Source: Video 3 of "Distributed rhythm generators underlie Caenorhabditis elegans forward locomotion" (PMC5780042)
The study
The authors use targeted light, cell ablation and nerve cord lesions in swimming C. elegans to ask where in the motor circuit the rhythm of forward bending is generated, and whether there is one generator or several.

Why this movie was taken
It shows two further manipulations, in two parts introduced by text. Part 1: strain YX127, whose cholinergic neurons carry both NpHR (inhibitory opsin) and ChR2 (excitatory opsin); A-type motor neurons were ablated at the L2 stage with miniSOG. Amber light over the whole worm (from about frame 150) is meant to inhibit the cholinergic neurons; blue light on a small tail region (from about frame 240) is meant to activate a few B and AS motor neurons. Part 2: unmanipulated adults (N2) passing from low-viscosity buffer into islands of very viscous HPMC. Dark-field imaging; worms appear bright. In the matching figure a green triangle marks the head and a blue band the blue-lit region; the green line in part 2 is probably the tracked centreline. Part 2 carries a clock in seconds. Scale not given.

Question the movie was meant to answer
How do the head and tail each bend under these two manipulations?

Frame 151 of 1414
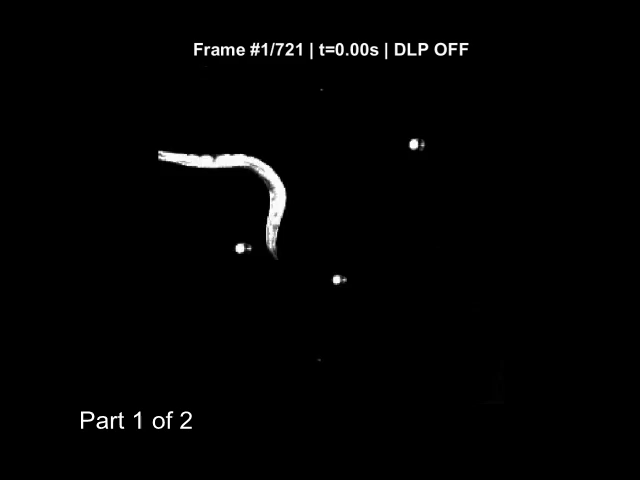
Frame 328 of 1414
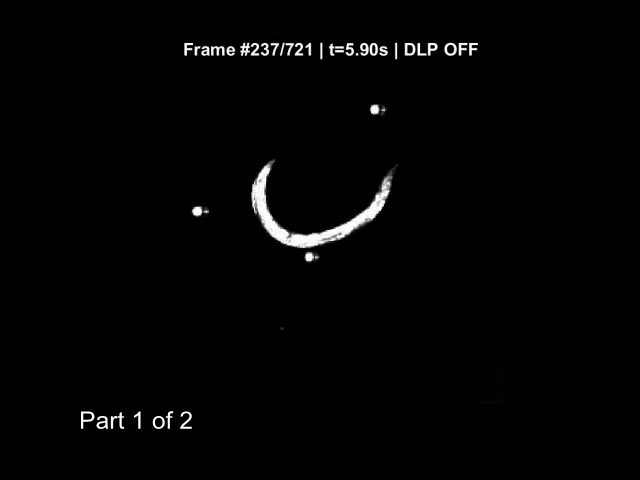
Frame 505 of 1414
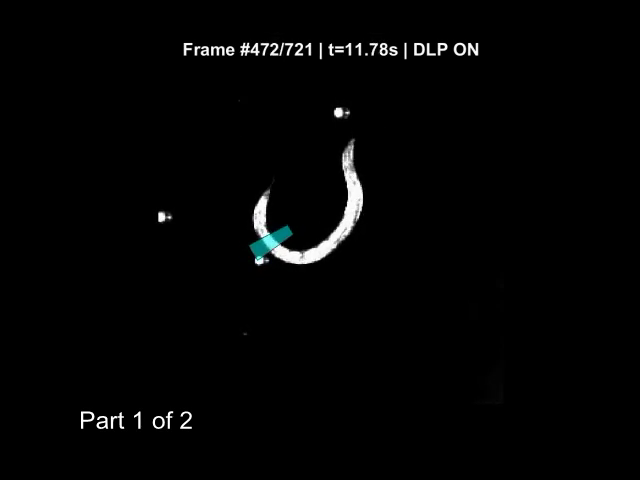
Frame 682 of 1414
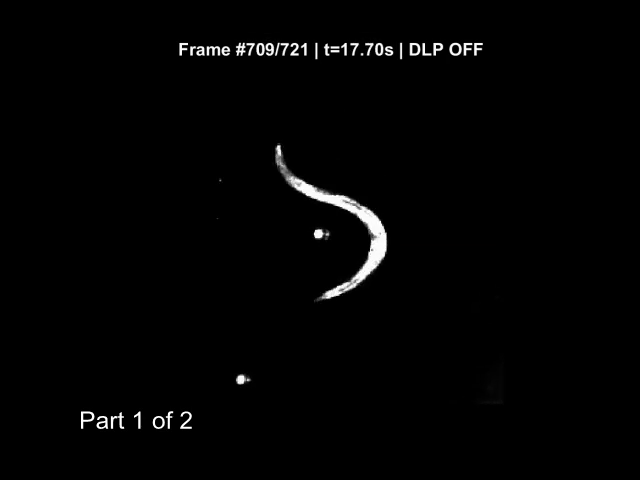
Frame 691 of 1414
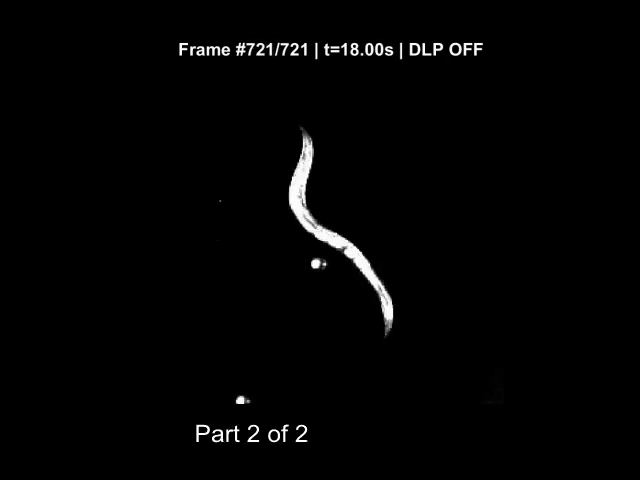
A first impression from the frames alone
The driven tail beats faster than the worm's own undisturbed swimming rhythm. Frames: before amber, head and tail share one wave at about 1.1 Hz. Under amber plus tail blue light, most tail intervals are 0.5-0.7 s, about 1.5-2 Hz. Inference: the tail is not simply returning to the whole-body rate. Coupling to the head may normally hold the posterior circuit below its own rate, or steady ChR2 drive may speed it up. The part 2 tail, about 1.2 s per beat without opsin, stays close to that worm's initial 1.1 s cycle, which favours extra drive in part 1. Partial strokes also travel less and could be faster for that reason.

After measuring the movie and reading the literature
Uncoupled worm tail beats faster but smaller
In one swimming worm whose nerve cells were silenced while a patch of tail was switched on with light, the tail beat in bursts about one and a half times faster than the worm had been swimming, but with smaller strokes, and the source paper already reports this kind of tail speed-up.

What cannot be tested comes first. Blue light was not graded, the tail was not driven without global inhibition, and only one blue-lit worm is shown. So the cause of its tail rate is inferred.

A swimming worm normally carries one bending wave from head to tail. In part 1, the tail's rate by the paper's own metric was 1.10 Hz before light, 1.59 Hz with amber over the body and blue on the tail, and 1.15 Hz after release, while the head slowed from 1.09 to 0.79 Hz. Beats are plain in raw frames and in the published map of this worm. Eleven of 17 blue-window intervals were shorter than 0.85 s, against none of five at baseline.

The effect is smaller than first described. Nine of 17 intervals were 0.7 s or less (nine of 13 in the first reader's window). The tail beats in bursts, so its mean rate is only 1.26 Hz, and late beats are weak. Strokes are about half size. Fast half-strokes bend at normal speed, but they were chosen by duration; over all blue strokes bending is slower. Small strokes probably contribute but do not explain everything.

Is it release from the head, or the opsin drive? In five of five parts of Videos 1 and 2, anterior or neck inhibition without blue light raised tail rate 1.3-1.5 fold, and it fell again in four of four with an after-period. These are chosen examples at coarse sampling. They show that drive is not required for a speed-up, not that it plays no part. Against a simple release story, cholinergic inhibition of the front slowed the mean tail rate in Fig 2D, and in Fig 6E tails behind two cuts were on average no faster than intact controls, by eye. Here the tail hardly moved under amber until blue began, so drive seems needed to start it. Part 2 cannot decide, since viscous fluid may load that worm's tail. I put release at about 65%, a material effect of drive on rate at about 25%.

The source paper has the finding. It calls these driven movements high-frequency and plots this worm, plots tail rate before and during inhibition, offers the bending-rate limit, and states that normal swimming lies between the uncoupled head and tail rates. The only addition is a baseline-relative number for one worm. Low interest.

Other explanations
1. ChR2 drive itself raises the rate. FOR: beats start within about 0.1 s of blue onset; isolated tails are not always fast; part 2 tail without opsin stays at 0.9-1.4 s per beat, against 0.9-1.5 s in its first 4 s. AGAINST: 5 of 5 undriven tails speed up by a similar factor; part 2 is confounded by viscous loading. About 25% that drive adds materially to rate. Drive does seem needed to start beating under amber.
2. Small strokes only, at a fixed bending speed. FOR: fast half-strokes bend at baseline speed; amplitude and duration correlate (0.63, on the selected set); the paper proposes this limit. AGAINST: unselected blue strokes are slower (11.5 units/s); whole-window tail rms rate falls from 16.0 to 10.9 here and falls in 5 of 5 other parts while frequency rises. About 40% as a contributor, under 10% as sole cause.
3. Tracking error or passive tail flick from the head. AGAINST: raw frames and published map show the beats; head rate is 0.79 Hz against 1.59 Hz in the tail. Under 3% for all the beats; one large reversal (8.8-9.3 s) coincides with an arriving head wave, so that beat may be partly head-timed.

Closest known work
Nearest: PMC5780042 (opened, source): same worm plotted, same phenomenon, same explanation; all that is left is an explicit 1.10 to 1.59 Hz for this one worm. PMC8560089 (opened, passages): relaxation-oscillator account of worm bending; no driven tail in the passages read. PMC6173582 (opened, passages): ChR2 on AS neurons in body segments did not markedly disrupt the wave; no global inhibition. PMC5780044, PMC6145852, PMC7930337 (abstract openings only): backward oscillators in A neurons, and models of nerve cord generators.

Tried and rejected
Raw-angle spectrum for the blue window: drift dominates (0.41 Hz), so the paper's derivative metric was run. Trough-only count: flattering, replaced by pooled counts. Unchanged bending speed as a general rule: holds only for duration-selected strokes and not for whole windows. Coordinate 92 gave extra noisy beats. Weak 0.5 s ripples after blue off (14-15 s): too near noise. Part 2 tracking jumps near 7.6 s and after 18.5 s, so only 0-4 and 12-15.4 s were used. Gating of tail bursts by head waves: one clear event, not testable. Video 5: no before-lesion baseline.

